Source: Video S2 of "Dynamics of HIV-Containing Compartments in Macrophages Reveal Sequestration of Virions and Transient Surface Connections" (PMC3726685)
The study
Infected macrophages hold HIV-1 particles in internal virus-containing compartments (VCCs), whose nature is debated. The authors infect human blood monocyte-derived macrophages with HIV-1 carrying GFP inside Gag, the structural protein that builds virus particles, and use live imaging and electron microscopy to study how these compartments form, what they contain and whether they connect to the cell surface.

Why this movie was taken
It gives a fast, close view of Gag in a living macrophage, after slower filming over days. The macrophage was infected for 5 days with HIV Gag-iGFP ΔEnv, a single-cycle virus lacking Env. One panel, greyscale: white is GFP fluorescence, reporting Gag (diffuse in the cytosol or gathered in compartments and particles). Single virions are below the resolution limit. Spinning disk confocal, 100× objective, 37°C, 5% CO2, one image every 50 ms; the printed clock runs from 00.000 to 09.033 s. No scale bar in the frames. No structure is labelled.

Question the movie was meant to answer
How is the Gag signal distributed in and around the compartments of this cell, and does it move over a few seconds?

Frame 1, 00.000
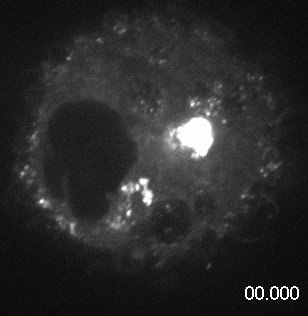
This is a primary human macrophage five days into producing HIV-1 Gag. Gag is made on cytosolic ribosomes; in general, its myristoylated matrix domain anchors it to membrane, where Gag molecules multimerise and bud as particles with help from the ESCRT machinery. In macrophages, particles also collect in VCCs, and whether these are endosome-like organelles or plasma-membrane-derived spaces, open or closed to the outside, is the debate. Without Env, progeny should not support new rounds of infection, so this Gag was most likely made by this cell, although recapture of released particles remains possible.

The cell is well into Gag expression. A diffuse cytosolic pool fills the cytoplasm but is excluded from a large, smooth-edged region, probably the nucleus, and from rounder areas near the periphery that are probably vacuoles. Gag is most concentrated in one large, irregular deep compartment, presumably a VCC, whose saturated signal hides any internal structure. Smaller clusters lie beside the nucleus and next to the large compartment, and puncta dot the cell margin; these could be assembly sites, particle groups or small compartments, since single virions are unresolved. One optical section cannot show whether they connect. The fast filming will test which Gag pools move within seconds.

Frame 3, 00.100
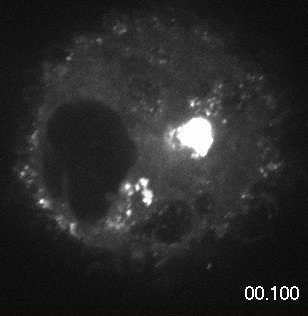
Over a tenth of a second, the Gag in this macrophage separates into nearly fixed and very mobile pools. The large VCC and its irregular edge hold their shape, as do most of the puncta at the cell margin, as expected for particles that are packed or tethered, although saturation would hide motion inside the VCC.

Inside the large round vacuole beside the perinuclear cluster, the faint Gag spots do not keep their positions: the two clear at the start fade or shift within 50-100 ms, and other faint spots appear. Particles loose in a watery lumen would probably do this, since a virion-sized object can diffuse about a micrometre in 50 ms and drift out of the optical section. Small vesicles passing above or below the vacuole are an alternative.

In the perinuclear cluster, the bright spot nearest the nucleus moves slightly and its dimmer neighbour rearranges, while adjacent spots stay put. That is local jostling, possibly within a small compartment; directed transport is not shown.

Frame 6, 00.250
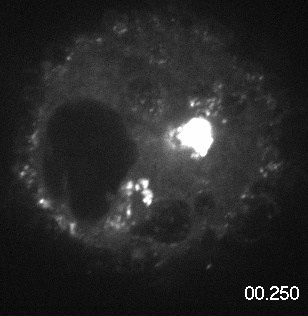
Gag is redistributing inside what is probably a small, fluid-filled compartment, the one in the perinuclear cluster that lies nearest the nucleus. Its signal goes from one dominant bright spot to a dimmer, rounded patch with a darker middle within 50 ms, then gathers again into a spot that ends slightly displaced, with fainter Gag beside and below it. The outline stays roughly in place, which favours the earlier idea of jostling within a compartment over transport of the whole organelle. Loose particles or particle clumps tumbling by diffusion could do this at such speed; new assembly would be too slow. Movement in and out of the optical section probably contributes, and no limiting membrane is labelled.

The neighbouring Gag clusters keep their positions, so a shift of the whole cell or focus is unlikely, but the bead nearest the large VCC changes shape between frames, so its Gag is probably mobile too. Faint spots keep changing in the large vacuole and in another dark area on the far side of the puncta that cap the large VCC, still consistent with mobile particles, while the large VCC keeps its outline, its interior hidden by saturation.

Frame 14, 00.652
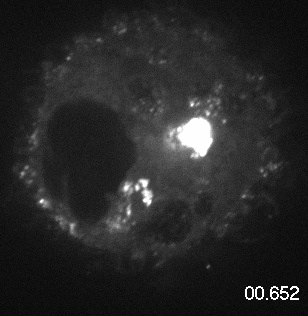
Gag in the compartment nearest the nucleus keeps reshuffling without leaving, which strengthens the case for mobile particles confined in a small lumen. Its signal spreads into a broad, dim patch, stretches by 0.45-0.50 s into an oval that is brightest at its nuclear end and reaches toward the neighbouring cluster, then condenses, with the brightest spot moving from the nuclear end toward the middle by 0.65 s. Repeated rearrangement within the same small area is what diffusing particles or clumps would do, and those moving during an exposure would smear into a patch. A flexible compartment changing shape or tumbling remains possible.

The adjoining Gag clusters hold their positions and show no obvious gain, so this movement gives no evidence of exchange between them. Most of their beads are steady, as if their particles were packed or tethered, but the bead nearest the large VCC again changes shape within 50-100 ms. Spots in the large vacuole still come and go, and puncta in a dark area between the nucleus and the large VCC also shift about, perhaps inside another vacuole. The large VCC and most peripheral puncta stay put. Mobility therefore seems to depend on the local compartment, not on overall cell movement.

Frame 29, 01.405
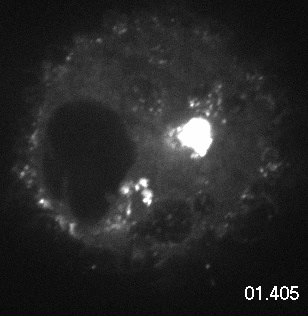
Gag in the compartment nearest the nucleus keeps cycling between dispersed and concentrated states, so its mobility is sustained. Its signal splits and dims a little by 0.75-0.9 s, gathers at the nuclear side by about 1.0 s, opens around a dim middle at 1.30 s, then forms one bright spot within a fainter halo. This reversal, without net travel, favours particles or clumps moving randomly in a confined lumen over directed transport. Passage through the optical section probably adds to the brightness swings.

The neighbouring clusters keep their places and the large VCC its outline, while faint spots in the large vacuole still change places. The smaller vacuole beside it behaves alike: a spot shows at about 0.8 s and again at 1.15-1.30 s, so mobile Gag is probably not special to one vacuole.

Two Gag puncta now lie beyond the main cell body. One, on the side of the vacuoles, has been bright and in place since the start. A second, off the nuclear end of the cell, becomes visible at about 1.0-1.15 s, shifts slightly outward and then stays. A freely diffusing virion would probably leave focus quickly, so both are perhaps attached to the substrate or a thin cell extension; appearance alone does not show release.

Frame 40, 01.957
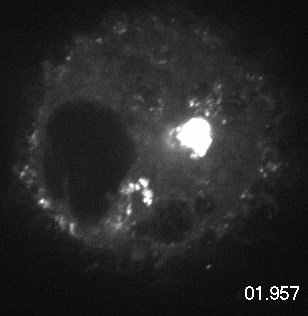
Gag in the compartment nearest the nucleus has now been mobile for almost two seconds, and its spots have used most of the space available to them. The bright spot lies on the nuclear side from about 1.5 to 1.66 s, returns to the middle by 1.76 s, and moves across by 1.96 s until the brightest Gag lies on the opposite side, against the neighbouring cluster, leaving a fainter remainder behind. Random wandering of particles or clumps in a shared lumen explains this shift. The neighbouring cluster keeps its place and gains no signal, so contact or transfer is not shown.

The large vacuole loses most of its visible spots after about 1.6 s. Its few mobile particles have probably drifted out of the optical section. In a small compartment beyond the large VCC, toward the cell margin, a bright Gag spot appears at about 1.46 s, moves within a narrow area and is gone by about 1.8 s, much as the vacuole's spots do.

Beyond the cell body, the punctum present from the start looks double at 1.51 s but stays within a small area, as two particles on a flexible tether might. The later punctum off the nuclear end fades to about half its brightness while barely moving, probably by leaving focus. The large VCC keeps its outline.

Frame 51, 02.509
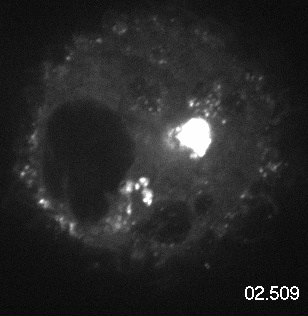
Gag in the compartment nearest the nucleus draws back from the side facing the neighbouring cluster, so its approach there was a passing position and not a merger. The bright spot is still on that side at 2.06 s. By 2.16 s the Gag forms a rounded patch with spots around a dimmer middle, and a dark gap separates it from the neighbour. It then gathers away from the neighbour, stretches into a short bar near 2.4 s, and condenses again near its middle. A dim middle could mean particles along the wall of a small lumen, but averaged over time the Gag is brightest in the middle of the compartment, so a chance arrangement of particles wandering through the whole lumen is more likely. The neighbouring cluster gains no signal, so stable transfer remains unsupported; its bead nearest the large VCC changes shape, from its own mobile Gag.

Gag spots are visible again in the large vacuole at 2.0-2.2 s, in changing positions, which supports drift out of the optical section over loss. The brighter punctum beyond the cell body splits into two dimmer lobes by 2.51 s and shifts only slightly, still consistent with tethering; the one off the nuclear end stays dim. The large VCC keeps its outline, its interior motion still hidden by saturation.

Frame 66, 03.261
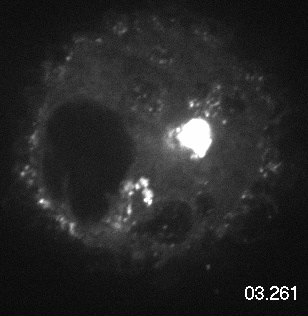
Gag particles keep changing places in the large vacuole, with a few spots visible through most of this interval. Faint Gag shows in its lower half at 3.0 s, and a distinct spot lies there by 3.21-3.26 s. Diffusion through a watery lumen would probably do this, although a vesicle passing above or below could look the same.

In the compartment nearest the nucleus, the bright Gag moves to the side away from the large VCC by 2.7 s, spreads into a dim patch near 2.8 s, and condenses and spreads again. By 3.26 s it is a dimmer, uneven patch with a small separate spot on the side away from the large VCC. The neighbours keep their places, so transfer is still not shown, although the bead nearest the large VCC looks mottled at about 2.6 s and fills again, as if its own particles were moving.

Beyond the cell body, the double-looking punctum keeps its two lobes until about 3.0 s and becomes compact by 3.1-3.2 s while barely shifting, as two tethered particles changing orientation might. The punctum off the nuclear end fades almost completely by about 3.1 s, perhaps by leaving focus. The large VCC and peripheral clusters stay put.

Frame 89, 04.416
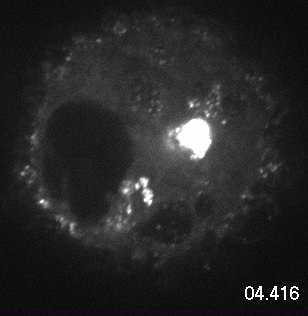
Gag in the smaller vacuole is again mobile, as it was in the first two seconds. Spots show inside it at about 3.6 and 3.7 s, and near its centre at 4.0 s, each gone within 50-100 ms. A particle crossing the optical section would look like this; a vesicle passing above or below remains possible, but the flicker fills the inside of each vacuole and drops at its rim, as expected if the particles are in the lumen.

The large vacuole loses its distinct spot within 50 ms and is nearly empty until about 3.6 s. It shows a diffuse patch near 3.8 s, then a spot again from 4.0 s that lies in a different place by 4.4 s. This fits particles drifting in and out of focus, though their identity cannot be followed.

In the compartment nearest the nucleus, Gag condenses by 3.7 s, spreads into a rounded patch by 3.8 s and condenses again, brightest on the side away from the large VCC at 4.4 s. Its neighbours hold position. The punctum outside the cell body lengthens, becomes compact, then dims while barely moving, still as if tethered.

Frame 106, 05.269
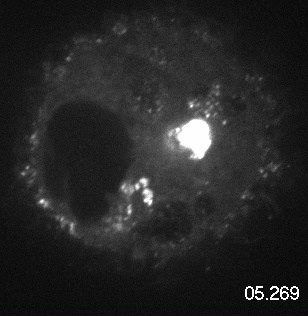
Mobile Gag in the smaller vacuole continues. A faint spot shows near its rim at about 4.9 s and again at 5.1 s, as expected if a particle repeatedly crosses the optical section. A vesicle above or below is still possible. The large vacuole loses its distinct lower spot soon after 4.4 s, while faint Gag comes and goes elsewhere in it.

In the compartment nearest the nucleus, the concentrated Gag rearranges. At 4.6-4.7 s its spots line up toward the neighbouring bead, and by 5.27 s they form a rounded patch with a dimmer middle, much as near 2.16 s. Such patterns have come and gone several times, each lasting only a frame or two, and on average Gag is brightest in the middle, so particles wandering through the whole lumen explain them better than a coat on its wall. The patch reaches toward its neighbour without visible transfer.

Puncta in the darker area between the nucleus and the VCC keep changing pattern, perhaps in another small vacuole. The outside punctum dims but barely moves, still as if tethered, and the large VCC keeps its outline.

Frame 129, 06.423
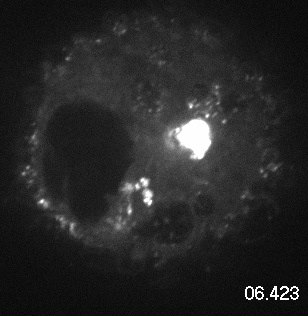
Gag particles are again visible in the large vacuole: faint separate spots show in its lumen by about 6.0 s, and several lie in its middle and lower part at 6.4 s. Their return after a sparse phase near 5.4-5.8 s again favours mobile particles passing through the optical section over permanent loss, although vesicles above or below remain possible. The smaller vacuole shows one of its clearest spots at 6.37 s, inside its lumen and gone by the next frame, which strengthens the case for mobile Gag there. In the dark area between the nucleus and the VCC, one Gag spot stays visible from about 5.3 to 5.8 s, moving only slightly, so some particles there are slower or partly held.

In the compartment nearest the nucleus, the dim-centred patch breaks up within 0.2 s. Gag brightens on the nuclear side, draws into an elongated band by about 5.8-6.0 s, rounds up again, then condenses toward its neighbour by 6.4 s. The ring-like pattern is therefore transient, probably one arrangement of wandering particles and not a fixed coat on the wall.

The bead-like neighbours and the large VCC keep their places, with no visible transfer, though the bead nearest the large VCC turns mottled near 5.4-5.6 s and fills again. The outside punctum dims without travelling, still as if tethered.

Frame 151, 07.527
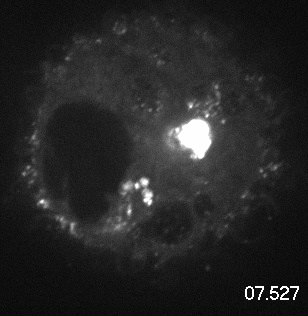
The Gag punctum beyond the cell body brightens again in the same place: it is barely visible until about 7.2 s, then returns as a compact spot by 7.3-7.5 s at roughly half its original brightness. Its earlier dimming was therefore at least partly reversible and not simply bleaching or departure, and a tethered particle swinging in and out of the optical section would probably do this.

The smaller vacuole shows a faint spot near its rim at about 6.6 s, one inside at 6.8 s and another near the rim at 7.5 s, so Gag stays mobile there. The large vacuole is nearly empty from about 6.7 s, shows a spot near its middle at 7.03 s, loses it by 7.2-7.3 s and then shows spots in other positions, still as drifting particles would, though vesicles above or below are not excluded.

In the compartment nearest the nucleus, bright Gag comes up against the neighbouring bead at about 6.9 s and withdraws, then ends as two unequal patches, the brighter toward its neighbour and the dimmer on the nuclear side. The bead-like neighbours keep their places with no gain in signal and the large VCC keeps its outline, so exchange between compartments remains unseen after more than seven seconds.

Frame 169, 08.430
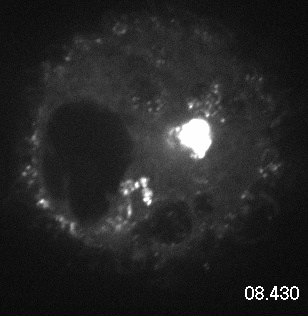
Gag in the compartment nearest the nucleus again passes through a dim-centred arrangement, one of many such episodes. Its spots lie around a dark middle at 7.58 s, merge into a rounded patch by 7.7 s, concentrate by about 8.0-8.1 s, then open by 8.43 s into several small spots around a darker middle, brightest on the side away from the large VCC. Each pattern is short-lived, while the average over time fills the lumen and is brightest in its middle, so several particles wandering through the whole lumen fit better than particles held at its wall.

The neighbouring bead nearest the large VCC changes from round to smaller and angular while staying in place, continuing the shape changes it has shown since the start. Its particles probably also jostle within a small compartment; the beads beside it stay much steadier, so a focus change is unlikely. Transfer remains unseen.

The large vacuole loses its lower spots, shows a diffuse patch nearer the middle at about 7.8 s, is nearly empty by 8.1 s, and has a faint patch again at 8.43 s, consistent with drifting particles. The smaller vacuole shows a streak at 7.58 s and a spot at its rim near 8.2 s. Puncta between the nucleus and VCC rearrange locally, while the outside punctum becomes double again with only a slight shift, still as if tethered.

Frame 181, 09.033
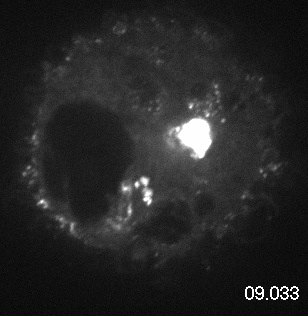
Gag in the compartment nearest the nucleus loses its dim-centred arrangement within about 0.1 s, spreads into an uneven patch by 8.8 s, then condenses from 8.93 s into one bright spot on the nuclear side with a fainter halo. A dark gap again separates it from the neighbouring cluster. Over nine seconds its pattern has changed with a half-time of about 50 ms, while its total signal has stayed within about 6% and its centre has barely moved. Particles or clumps wandering in a confined lumen therefore remain the best explanation, although a flexible, tumbling compartment is not excluded.

The bead nearest the large VCC becomes round again without moving away, still as if its own particles were jostling. The large vacuole loses its central patch, shows faint spots lower down near 8.9 s, then looks almost empty, as drifting particles would. The outside punctum loses one of its two lobes and shifts slightly, still as if tethered.

The large VCC keeps its outline throughout, but saturation hides its interior. Fast Gag motion is confined to about a dozen separate areas, including both vacuoles, and is weak at the margin and in the cytosol between them. Gag mobility therefore differs between compartments, and the movie cannot show whether any of them opens to the cell surface.

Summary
This macrophage makes Gag in its cytosol, and by day 5 Gag is spread through the cytoplasm and concentrated in one large VCC, a perinuclear cluster and puncta along the cell margin (0.000 s). Known biology is that Gag assembles at membranes and buds as particles, in macrophages mainly into VCCs (PMC4069574); no budding is visible here, and nine seconds is probably too short to follow it.

The movie shows that Gag mobility depends on the compartment. In the compartment nearest the nucleus, Gag rearranges with a half-time of about 50 ms throughout, passing repeatedly through spread, dim-centred (for example 2.16, 5.27 and 8.43 s) and condensed (9.03 s) states. Its total signal stays within about 6% and on average is brightest in the middle, so particles or clumps are probably wandering through a confined lumen, not coating its wall. Similar fast motion occurs in about a dozen separate areas: the neighbouring bead nearest the large VCC, the large vacuole (0.00, 3.26 and 6.42 s; nearly empty at 9.03 s), the smaller vacuole (1.25, 4.01 and 6.37 s), the dark area between the nucleus and the VCC, and small areas around and beyond the VCC. The other neighbouring beads, the peripheral puncta and the large VCC's outline are nearly still. An outside punctum fades and partly returns in place, as if tethered.

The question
The movie answers the question partly. It clearly shows that Gag is unevenly distributed: diffuse in the cytosol, highly concentrated in the large VCC, and gathered in smaller perinuclear and peripheral structures (0.000 s). It also clearly shows movement within seconds: the compartment nearest the nucleus reshuffles between 0.000, 0.652, 3.261 and 9.033 s, and spots in the large vacuole change between 3.261, 6.423 and 9.033 s. It does not show whether Gag moves inside the large VCC, because saturation hides it. In the study's bleaching movie of a different macrophage, a bleached part of a VCC does not refill over more than five minutes (Video S3), whereas bleached cytosol largely recovers within seconds (Video S4), so Gag in a large VCC can be far less free to spread. Virion identity, enclosing membranes, connections between compartments and openings to the surface also stay unresolved in one unlabelled optical section.

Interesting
Gag moves freely in one perinuclear compartment and in the bead nearest the VCC, but hardly in the beads between and beside them. The still beads may be more tightly packed, or their particles tethered, for instance by tetherin, which retains HIV in macrophage assembly compartments when Vpu is absent (PMC4081785). Confidence is high for the difference, low for the cause. Unsaturated imaging with particle tracking, FRAP and tetherin knockdown, followed by correlative electron microscopy, would test it.

Faint Gag spots move in both the large and the smaller vacuole, and the flicker fills each vacuole and stops at its rim. Sparse particles probably float in a watery lumen, perhaps in macropinosomes. Confidence is high that the motion is confined to the vacuole areas and moderate that it is luminal; vesicles above or below would not be expected to respect the rim. A membrane marker, fluid-phase dextran and fast volumetric imaging would distinguish these.

At the cell margin, a small cluster looks ring-like throughout and barely moves. Gag may line a small vacuole or a fold of plasma membrane, in contrast to the lumen-filling Gag of the mobile compartments. Confidence is low, since a few puncta could form a ring by chance. Super-resolution imaging with a membrane dye, plus a membrane-impermeant surface probe, would test its wall and access.

